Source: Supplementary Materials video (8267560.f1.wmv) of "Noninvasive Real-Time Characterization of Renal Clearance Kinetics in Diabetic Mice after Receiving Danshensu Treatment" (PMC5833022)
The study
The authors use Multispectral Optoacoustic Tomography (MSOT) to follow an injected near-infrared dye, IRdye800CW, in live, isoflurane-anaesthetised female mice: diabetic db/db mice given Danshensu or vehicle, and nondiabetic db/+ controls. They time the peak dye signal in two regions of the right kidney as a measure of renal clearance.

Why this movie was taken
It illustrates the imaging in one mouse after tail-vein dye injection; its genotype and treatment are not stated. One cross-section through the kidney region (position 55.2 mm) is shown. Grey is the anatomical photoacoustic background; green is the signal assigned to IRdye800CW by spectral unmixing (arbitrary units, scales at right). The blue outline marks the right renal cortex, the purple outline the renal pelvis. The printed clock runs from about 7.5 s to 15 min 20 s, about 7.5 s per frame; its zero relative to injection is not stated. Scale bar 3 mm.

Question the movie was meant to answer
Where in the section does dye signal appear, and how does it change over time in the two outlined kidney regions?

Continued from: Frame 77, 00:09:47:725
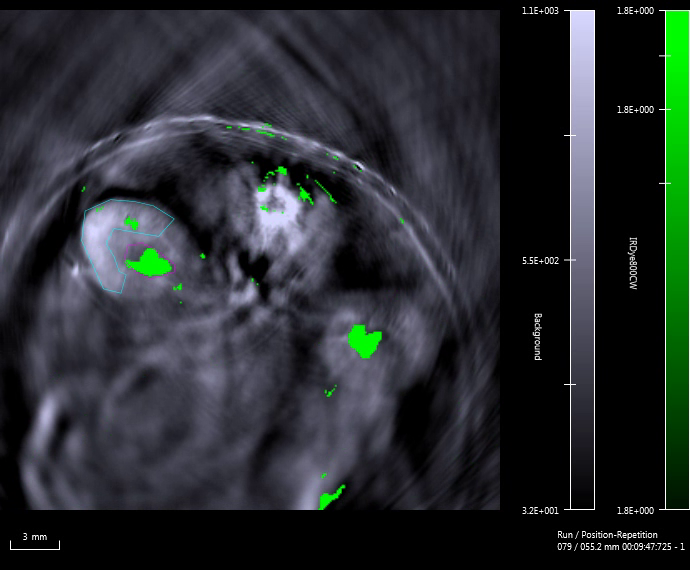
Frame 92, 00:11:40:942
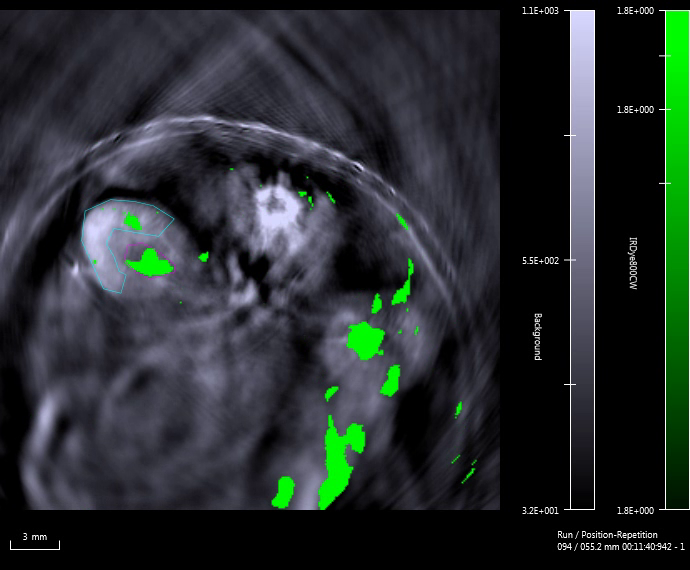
Both kidneys now hold their remaining detectable dye mainly in their urine-collecting regions, while the right cortex stays largely cleared. The right pelvis and left medial patch keep solid IRDye800CW signal throughout. The right cortical rim returns as a lateral band at 10:02, 10:17 and most extensively at 10:32, nearly disappears in the frames between, is gone by 10:48 and shows a smaller patch at 11:18. Tubules could not refill and empty within single 7.5-second steps, so the cortex is probably hovering near the cutoff; my 9:47 reading of sustained loss needs that qualification.

The small inner dorsal patch persists throughout, like the pelvis and unlike the flickering rim. It could be urine in a pelvic recess or in collecting ducts near the medulla, although it lies inside the cortical outline; dye held in tubular cells remains possible.

At 11:40 signal spreads around the left kidney and through ventral tissue, probably gut or spleen, after only scattered spots before. The right kidney barely changes and the great vessels stay unmarked, arguing against recirculation. Gut movement or local unmixing error is likelier; bile-excreted dye would have to persist.

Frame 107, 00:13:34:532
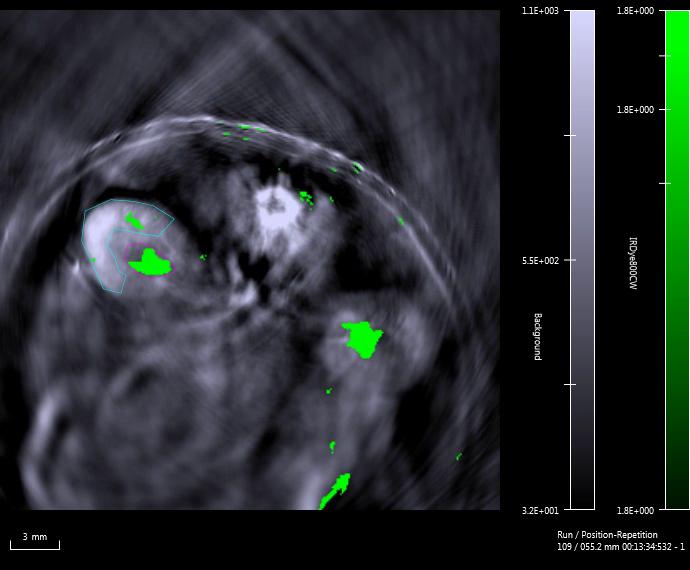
Both kidneys continue to hold dyed urine centrally, with little detectable dye left in cortex. For nearly two minutes the right pelvis and left medial patch keep almost the same solid IRDye800CW area. Both cortical rims return together at 11:48, as a broken right band and scattered left patches, and have gone one step later; afterwards the left rim is essentially absent and the right shows only brief patches, notably at 13:27. That joint return is too fast for filtrate and shows cortex near the cutoff. Low plasma dye would leave little new tracer to filter, and the pelvis may drain slowly because general anaesthesia is known to confound filtration rate (PMC4556979). Area alone cannot show whether pelvic concentration is already falling.

The small inner dorsal patch also persists but shrinks to roughly half its area, so whether it lies in collecting ducts, a pelvic recess or tubular cells, it is probably fading slowly.

The spread around the left kidney and ventral tissue at 11:40 has collapsed by 12:04, supporting motion or unmixing error. One ventral streak remains throughout, along a strongly absorbing edge that is probably gut or spleen. The same edge was already marked at 0:07, before the right kidney held any detectable dye, so a fixed unmixing error there is likelier than bile-excreted dye.

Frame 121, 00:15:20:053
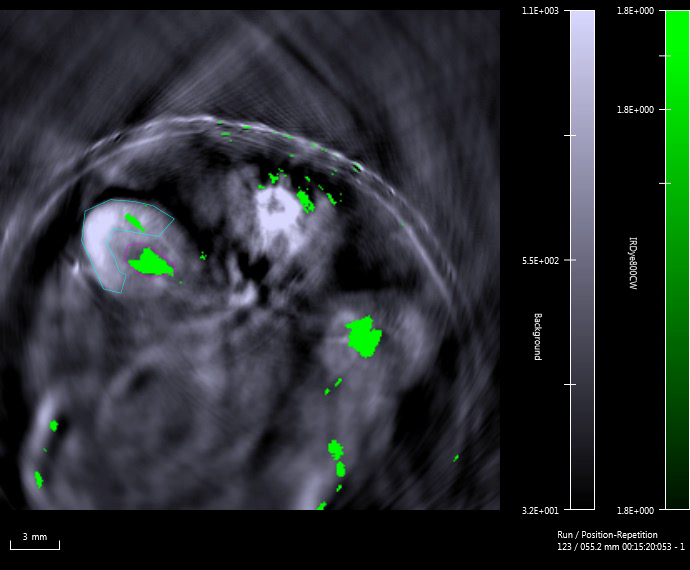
Both kidneys end the recording still holding dyed urine centrally, so their collecting regions have not visibly emptied. The right pelvis and left medial patch keep solid IRDye800CW signal throughout, and the small inner dorsal patch of the right kidney also persists, its compartment still unresolved.

The right cortical rim returns in force twice, each time for one frame: at 14:35, with only modest signal over spine and skin, and at 15:05, with a surge over spine, skin and flanks and a partial left rim. Tubules could not refill and clear that fast. The spine shifts by about 0.1 mm at 15:05, so movement probably contributes there; at 14:35 the kidney stays in place, so a change in unmixing is likelier. Both returns suggest that residual cortical dye remains just below the cutoff rather than being gone.

The ventral streak shrinks at 14:42, recovers, then nearly vanishes as patches appear farther dorsally. It is less stable than I described, which further weakens the case for bile-excreted dye; shifting gut is plausible.

Overall, cortex marks first and largely clears, while the pelvis marks later and retains dye. That order fits filtration and tubular transit, but detection area cannot time either peak.

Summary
The kidneys filter plasma at cortical glomeruli; tubules process the filtrate, and urine drains through the medulla to the pelvis. IRDye800CW is known to leave largely by this route. At 0:07 the right kidney is unmarked. By 0:15 dye probably fills the great vessels, though slight body movement in that frame could add false signal, with only thin signal in the outer cortex; by 0:30 the cortex carries a thick crescent, probably blood dye plus early filtrate. Cortical signal moves deeper until about 1:15, then returns outward. A brief pelvic patch at 0:30 was probably hilar blood. Sustained pelvic signal starts at 1:07 and forms a solid oval by about 2:15, consistent with dyed urine. Cortical signal is broadest between about 1:45 and 2:00 and then declines gradually, losing its inner margin first: roughly half the outlined cortex at 3:00, two fifths at 4:30, a fifth at 7:00, and specks by 9:09. Both kidneys lose their cortical rims together at about 9:00, with single-frame or brief returns later, largest at 14:35 and 15:05. The pelvis stays marked to 15:20, but from about 6:00 to 9:00 its signal withdraws from the cortex-facing side and spreads ventrally toward the hilum. The left kidney's central patch grows slowly and persists. Most joint fluctuations of rims, spine and skin occur without visible kidney movement and probably reflect unmixing changes.

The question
The movie answers partly. Dye is detected first ventral to the spine (0:15), then in the right cortex (0:15 to 0:30), then durably in the pelvis (from 1:07). The cortex declines from about 2:00 and largely clears by 9:09 to 9:47, while the pelvis keeps its signal to 15:20. Frames at 0:07, 1:22, 3:46, 7:54 and 15:20 show this sequence, which fits filtration followed by urinary drainage. In healthy mice imaged this way, cortex peaked at about 30 s and papilla and pelvis at 1.5 to 3 minutes (PMC4556979). This movie does not show when either region peaks: the dye scale reads 1.8 throughout, so marked area shows detection, not concentration. The unknown injection time, and a single mouse of unstated genotype and treatment, leave clearance rate and any diabetes or Danshensu effect unanswered.

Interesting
First, a small inner dorsal patch in the right cortical outline stands out from about 8:02 and persists to 15:20 while the outer rim clears, roughly halving after 11:48. It could be urine in collecting ducts or a pelvic recess, or dye held in tubular cells. Its persistence is fairly secure, its compartment unknown. Fluorescence microscopy of kidney sections taken at 15 minutes could locate it.

Second, the two cortical rims fade out together at about 9:00, although they had flickered for minutes; the left rim still forms a long crescent at 8:39. Falling plasma dye would reach both kidneys at once, but so would a change in detection, so confidence is moderate. Raw dye intensities in both kidneys and a blood time course would separate these.

Third, the right pelvic patch shifts by about 0.4 mm toward its ventral, hilar side between 5:47 and 9:09, while the kidney itself moves less than 0.1 mm within the section. Dye leaving the papilla and collecting in the pelvis proper is plausible, and slow urine flow under anaesthesia could keep it there; a changed imaging plane is possible, so confidence is moderate. Separate papilla and pelvis regions across several slices, before and after a fluid load or diuretic, with bladder imaging, would test it.

